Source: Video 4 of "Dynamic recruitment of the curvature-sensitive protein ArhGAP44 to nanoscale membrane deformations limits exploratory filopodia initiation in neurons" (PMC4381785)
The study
The authors raise or lower the level of ArhGAP44 in cultured rat hippocampal neurons and film the dendrites, to test what this protein does in the formation and turnover of dendritic protrusions. ArhGAP44 has a membrane-curvature-sensing N-BAR domain and a GAP domain that acts on the small GTPases Rac and Cdc42.

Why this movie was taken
It is one of the knockdown examples in the time-lapse series comparing control, knockdown and overexpressing neurons. The neuron was co-transfected at 7 days in vitro with diced RNA (an siRNA pool) against ArhGAP44 and a cytosolic fluorescent reference, and imaged live at 12 days in vitro on a spinning disc confocal microscope. Single greyscale panel: brightness reports the cytosolic reference, not ArhGAP44 or actin; the exact fluorescent protein is not stated. One frame every 60 s, 9 frames, printed clock 0 to 8 min. Scale bar 2 µm. No control is shown in this file.

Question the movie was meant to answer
How do the shape of the dendrite and its protrusions behave over several minutes in a neuron with reduced ArhGAP44?

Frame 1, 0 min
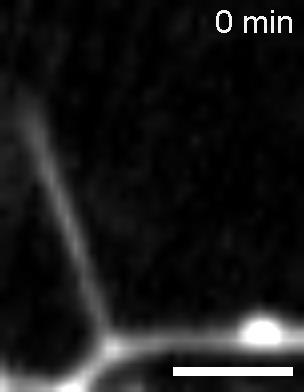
This thin stretch of hippocampal dendrite carries one long filopodium-like protrusion, at an age when dendrites normally extend many such processes to explore for axon partners; some later become spines. In neurons generally, actin polymerization against the membrane drives these protrusions, and active Rac and Cdc42 promote that polymerization through Arp2/3 and other effectors. A GAP such as ArhGAP44 speeds GTP hydrolysis and switches these GTPases off, and its N-BAR domain could direct that brake to curved patches of membrane. With ArhGAP44 reduced, the brake should be weaker, so the test is whether protrusions start, extend or collapse differently.

At this moment the protrusion reaches about 4 µm, runs nearly straight and has no bulbous head, so it resembles a filopodium more than a mature spine. Its cytosolic signal is much weaker than the shaft's, as expected for its small volume, and fades toward the tip, which may be thinning or leaving the focal plane. It arises at a bend where the shaft brightens slightly. Farther along, a compact bright swelling holds more cytoplasm; it could be a varicosity or a stubby spine seen from above. The shaft between them is smooth, with no other protrusion resolved. One frame cannot show whether any of this is stable.

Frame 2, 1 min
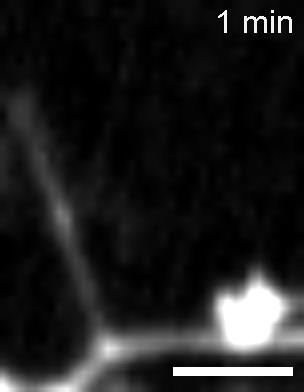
The dendrite pushes out membrane at the compact swelling: within one minute, the smooth bump has become an irregular, lobed outgrowth about 1.2 µm wide, with a pointed tip reaching roughly 0.7 µm farther from the shaft. A fainter extension also leaves its far side. This makes a static varicosity or settled stubby spine less likely than I suggested; the swelling is an active protrusive site.

Broad lobes with a spike suggest branched actin driving a small lamellipodium-like sheet that elongates faster at the point. In cultured neurons of similar age, most dendritic filopodia contain Arp2/3 and myosin II but not the bundler fascin (PMC9998662), so the spike need not mean a switch to parallel bundles. Weaker braking of Rac and Cdc42 could favour this, but the cytosolic reference shows neither actin nor GTPase activity, and without a control the link to knockdown is a guess. The saturated signal indicates more cytoplasm here, though a focus shift or an overlapping process could contribute.

The long filopodium keeps nearly its length, leaning slightly, and the intervening shaft stays smooth, so the change is local.

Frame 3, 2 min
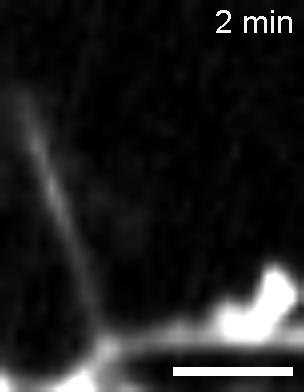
The outgrowth reshapes instead of simply enlarging: the dendrite narrows the broad, lobed mass into a thick finger about 0.6 µm wide that leans away from the long filopodium, while the opposite lobe sinks by roughly 0.2 µm into a low shoulder. The finger reaches hardly farther than last minute's spike, but cytoplasm now fills it to a blunt end. Protrusion on one side and withdrawal on the other within a minute suggest that actin assembly has shifted along the membrane, probably with disassembly or contraction at the shoulder. A spine-like head could rearrange this way too, so its fate is open.

Between the two protrusions, the shaft is no longer quite smooth: it bulges faintly and brightens about 1 µm from the outgrowth, perhaps a new protrusive site or just passing cytoplasm. The filopodium persists at similar length; its brightest stretch lies about 0.5 µm closer to the tip, which could reflect cytoplasm moving outward or a tilt through focus.

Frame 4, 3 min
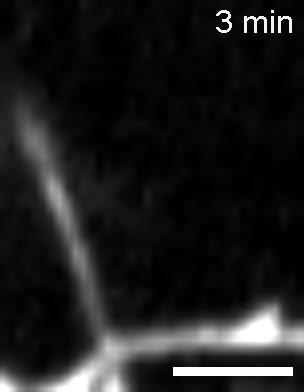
The dendrite takes back most of the finger it had just filled: the tip drops by about 0.6 to 0.7 µm in one minute, leaving a low triangular peak about 0.8 µm wide with a faint point, and the earlier shoulder flattens into the shaft. A full cycle of protrusion and withdrawal within three minutes argues against a maturing spine head. Retraction this fast probably means that actin disassembly, perhaps aided by myosin contraction, has overtaken assembly. Weaker braking of Rac and Cdc42 need not stabilize a protrusion, but this movie cannot tie the turnover to knockdown.

The neighbouring shaft brightens by about 15%, which could be displaced cytoplasm draining back, although a focus change could contribute. The faint bulge I suspected as a new protrusive site has smoothed out, and a bright patch now sits about 0.5 µm closer to the outgrowth, favouring moving cytoplasm.

The filopodium keeps its length but gains about 45% in total cytosolic signal, spread along all of it and strongest in proportion near the base. It may be filling with cytoplasm as the outgrowth empties, or tilting into focus; it has no local swelling yet, so the collapse has not started a second outgrowth there. Below its base, a short bright process becomes clearer, but it is cut off by the field.

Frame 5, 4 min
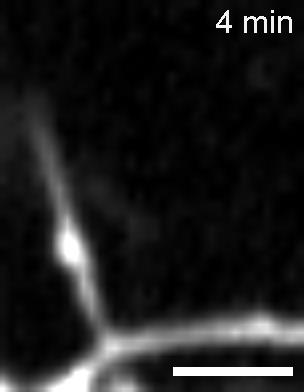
The dendrite now opens a second active site on the long filopodium itself. About 1.7 µm from the base, where the process was thin and even a minute ago, it forms a swelling roughly 0.5 µm wide and 0.8 µm long that bulges to the side away from the old outgrowth. A free cytosolic protein spreads over microns within seconds, so this brightness reports added local volume rather than trapped label. The stretch down to the base also brightens while the outer half dims by about a quarter, so volume, or focus, has shifted shaftward. Branched actin pushing a small lobe from the filopodium's side could create the swelling, much as I proposed on the shaft; a travelling membrane bulge or a lobe rising toward the focal plane is also possible. A very faint band on the other side reaches about 1.2 µm from the filopodium; it may be a thin out-of-focus process, so unseen membrane may already lie there.

The outgrowth, meanwhile, completes its withdrawal, leaving a bump of 0.1 to 0.2 µm. The shaft beside it dims by about 15%, while the stretch nearer the filopodium does not. The filopodium keeps its length of about 4 µm and its upper part leans about 0.2 µm toward the old outgrowth's side. Any link to reduced ArhGAP44 remains untested here.

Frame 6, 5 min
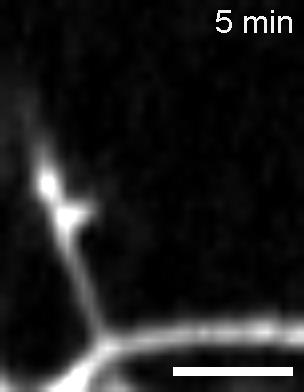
The filopodium has turned its single swelling into two active sites farther out, and one now sends out a side branch. The site at 1.7 µm from the base has thinned. A triangular swelling sits at about 2.2 µm, with a tapered spike reaching roughly 0.5 µm toward the old outgrowth's side, opposite last minute's bulge, and a compact swelling lies at about 2.8 µm. The process below them is narrower and dimmer, so local volume has shifted distally. That favours the travelling bulge over my fixed side lobe, although collapse of one lobe and birth of two others could look the same at one frame per minute.

The apparent shift is about 0.5 to 1.1 µm in the minute. In young neurites, growth-cone-like actin waves travel outward at 2 to 3 µm/min (PMC4805541), while in other dendrites actin blobs move at about 1 µm/min and stall where branches emerge (PMC6168249). Something like the slower kind is possible here, with branched actin spreading the membrane and faster elongation at one corner drawing out the spike. Beyond the upper swelling the filopodium is fainter, so its tip may be thinning or leaving focus.

The old outgrowth's last bump has flattened, leaving only a bright patch in the shaft.

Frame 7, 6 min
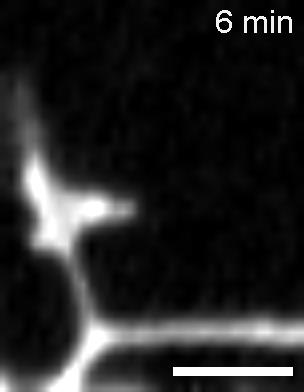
The filopodium widens its two swellings into one growth-cone-like expansion and drives the side spike out into a real branch. The branch tip advances about 0.7 µm in the minute, to roughly 1.4 µm from the parent process. Cytoplasm fills its thick base and a bulge partway along, leaving a thinner end. That suggests branched actin widening the base while faster elongation pushes the tip, though actin is not labelled, and the faint band seen here at minute 4 means part of the advance could be dim membrane filling or coming into focus. The filopodium's total cytosolic signal rises by about 70% while the neighbouring shaft stays steady, so the expansion probably gains volume rather than only rearranging it.

On the opposite side, a blunt lobe now spreads about 1.8 µm from the filopodium's base, at the level of minute 4's swelling. The active zone has therefore grown back toward the shaft as well as outward, so my travelling bulge was too simple; repeated local protrusion fits better.

The stem below stays narrow and almost straight, but its junction with the shaft shifts about 0.3 µm and brightens. The expansion may be pulling on the dendrite, although drift of the whole neurite could contribute. Beyond the expansion the filopodium's faint tip persists, so branching has not replaced it.

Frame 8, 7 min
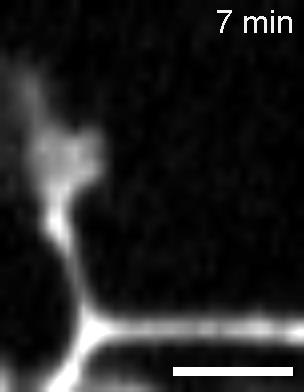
The filopodium abandons the side branch and spreads a broad, lobed sheet farther out. The branch that reached about 1.4 µm has vanished from its site, and an expansion about 1.2 µm wide now sits near 2.9 µm from the base, its side edge ending in two blunt corners. The branch may have retracted while a new lobe spread, or swung distally and merged into the sheet; a one-minute gap cannot separate these. Either way, calling it a real branch was premature.

The sheet is wider but much dimmer than last minute's expansion, so its cytoplasm is probably spread thin, as in a lamellipodium or growth cone built on branched actin. Summed signal in the outer part rises by about half while the old branch level loses more than half, and the whole process loses only about 13%; volume has therefore mostly moved outward, though saturation last minute hides some of the loss and defocus could also dim the sheet. Nearer the base, the blunt lobe has shrunk to a compact swelling at about 1.9 µm. The net outward shift partly revives the travelling-wave idea.

The stem stays thin and nearly straight. The junction creeps another 0.1 µm in the same direction and stays bright, so any pull on the shaft has not visibly relaxed when the branch disappears. The faint tip persists beyond the sheet. Whether reduced ArhGAP44 causes this restlessness remains untested here.

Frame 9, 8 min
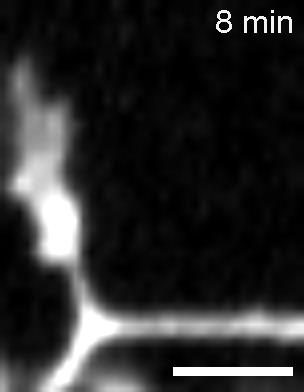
The filopodium draws in the side of its sheet and builds volume nearer the shaft. The sheet's side edge retreats by about 0.5 µm, leaving a strip roughly 0.8 µm wide whose blunt corner reaches about 0.4 µm farther out, beside a clearer tip. The compact swelling at 1.7 µm, meanwhile, grows to about 0.7 by 1.2 µm and saturates, and a small knob appears at about 2.6 µm on the side away from the old outgrowth.

The swelling did not simply take cytoplasm squeezed from the sheet: the signal around the swelling at least doubles while the outer part holds its own or gains slightly, so the whole process brightens by more than 40%. New branched actin probably widened the process and let cytoplasm in from the shaft, though a tilt into focus could add brightness, since the tip and shaft also brighten. Because volume builds at the minute-4 site while the sheet's corner moves outward, a single outward wave does not fit; repeated, partly independent protrusion fits better.

Over eight minutes, lobes and branches came and went on a persistent process whose stem stayed thin, and no stable spine head formed. That is rapid shape turnover, but without a control or actin label, its dependence on reduced ArhGAP44 is unproven here.

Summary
Dendrites explore with actin-driven protrusions. In other work, active Rac and Cdc42 promote the actin assembly behind them, and ArhGAP44 is a GAP for both (PMC10129027). Dendritic filopodia in culture are built largely on Arp2/3-branched actin with myosin II, not on fascin bundles (PMC9998662).

In this knockdown neuron, a compact shaft swelling (0 min) became a lobed outgrowth (1 min) and a thick finger (2 min), then collapsed to a low bump (3 to 4 min). As it withdrew, the filopodium brightened along its length (3 min) and then became active: a swelling formed about 1.7 µm from its base (4 min), and two swellings with a side spike lay farther out at 5 min. By 6 min they had become a growth-cone-like expansion with a branch about 1.4 µm long. A dim, broad sheet had replaced the branch at 7 min, and by 8 min the sheet had narrowed while the process gained cytoplasm near the minute-4 site. The filopodium itself persisted at 4 to 4.5 µm on a thin stem, while its total signal rose at least 3.5-fold, against about 1.5-fold in the neighbouring shaft. Local actin assembly and disassembly probably drove these changes, but actin was not labelled.

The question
The movie answers the descriptive question partly. The dendritic shaft kept its overall course, but one site on it protruded and withdrew within about four minutes (0 to 4 min). The long filopodium kept its length while its sides swelled, branched and spread (4 to 8 min). Shape therefore changed every minute, and no stable spine head appeared. One short stretch of one neuron, sampled once a minute, cannot give rates of initiation or lifetimes, and focus shifts may alter apparent width.

The movie alone does not show whether reduced ArhGAP44 causes this behaviour. Companion movies of marker-only neurons, also imaged at 12 days in vitro, give context: one protrusion of about 2 µm held its form for 43 min, while another dendrite raised and lost shaft lobes within minutes, so transient lobes alone are not specific to knockdown. The outlined area changed by about 40% per minute here and 30 to 40% in two other knockdown examples, but only 10 to 15% in those two marker-only movies. That fits faster turnover after knockdown, yet these are selected examples with different display settings, not a matched test, and none reports GTPase activity.

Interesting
1. The shaft outgrowth collapsed just as the filopodium brightened and swelled (3 to 4 min). The two sites may compete for actin, regulators or cytoplasm, or a wave may have passed between them. Confidence is low, since this happened once. Faster imaging of an actin probe with a membrane marker, plus cross-correlation across many dendrites, would test it.

2. The filopodium swelled repeatedly around 1.7 to 1.9 µm from its base (4, 6, 7 and 8 min), suggesting a preferred site, perhaps an adhesion or local Rac activity. Confidence is moderate for the recurrence and low for the cause. Rac and Cdc42 biosensors with an adhesion marker could test it.

3. The filopodium's junction with the shaft brightened and moved from 6 min, ending about 0.4 to 0.5 µm from its starting position, while the stem stayed nearly straight. Traction from the expansion could do this, but the neighbouring shaft shifted about 0.3 µm, so drift may explain much of it. Confidence is low. Fiducial beads, traction-force imaging and myosin II inhibition would separate these explanations.

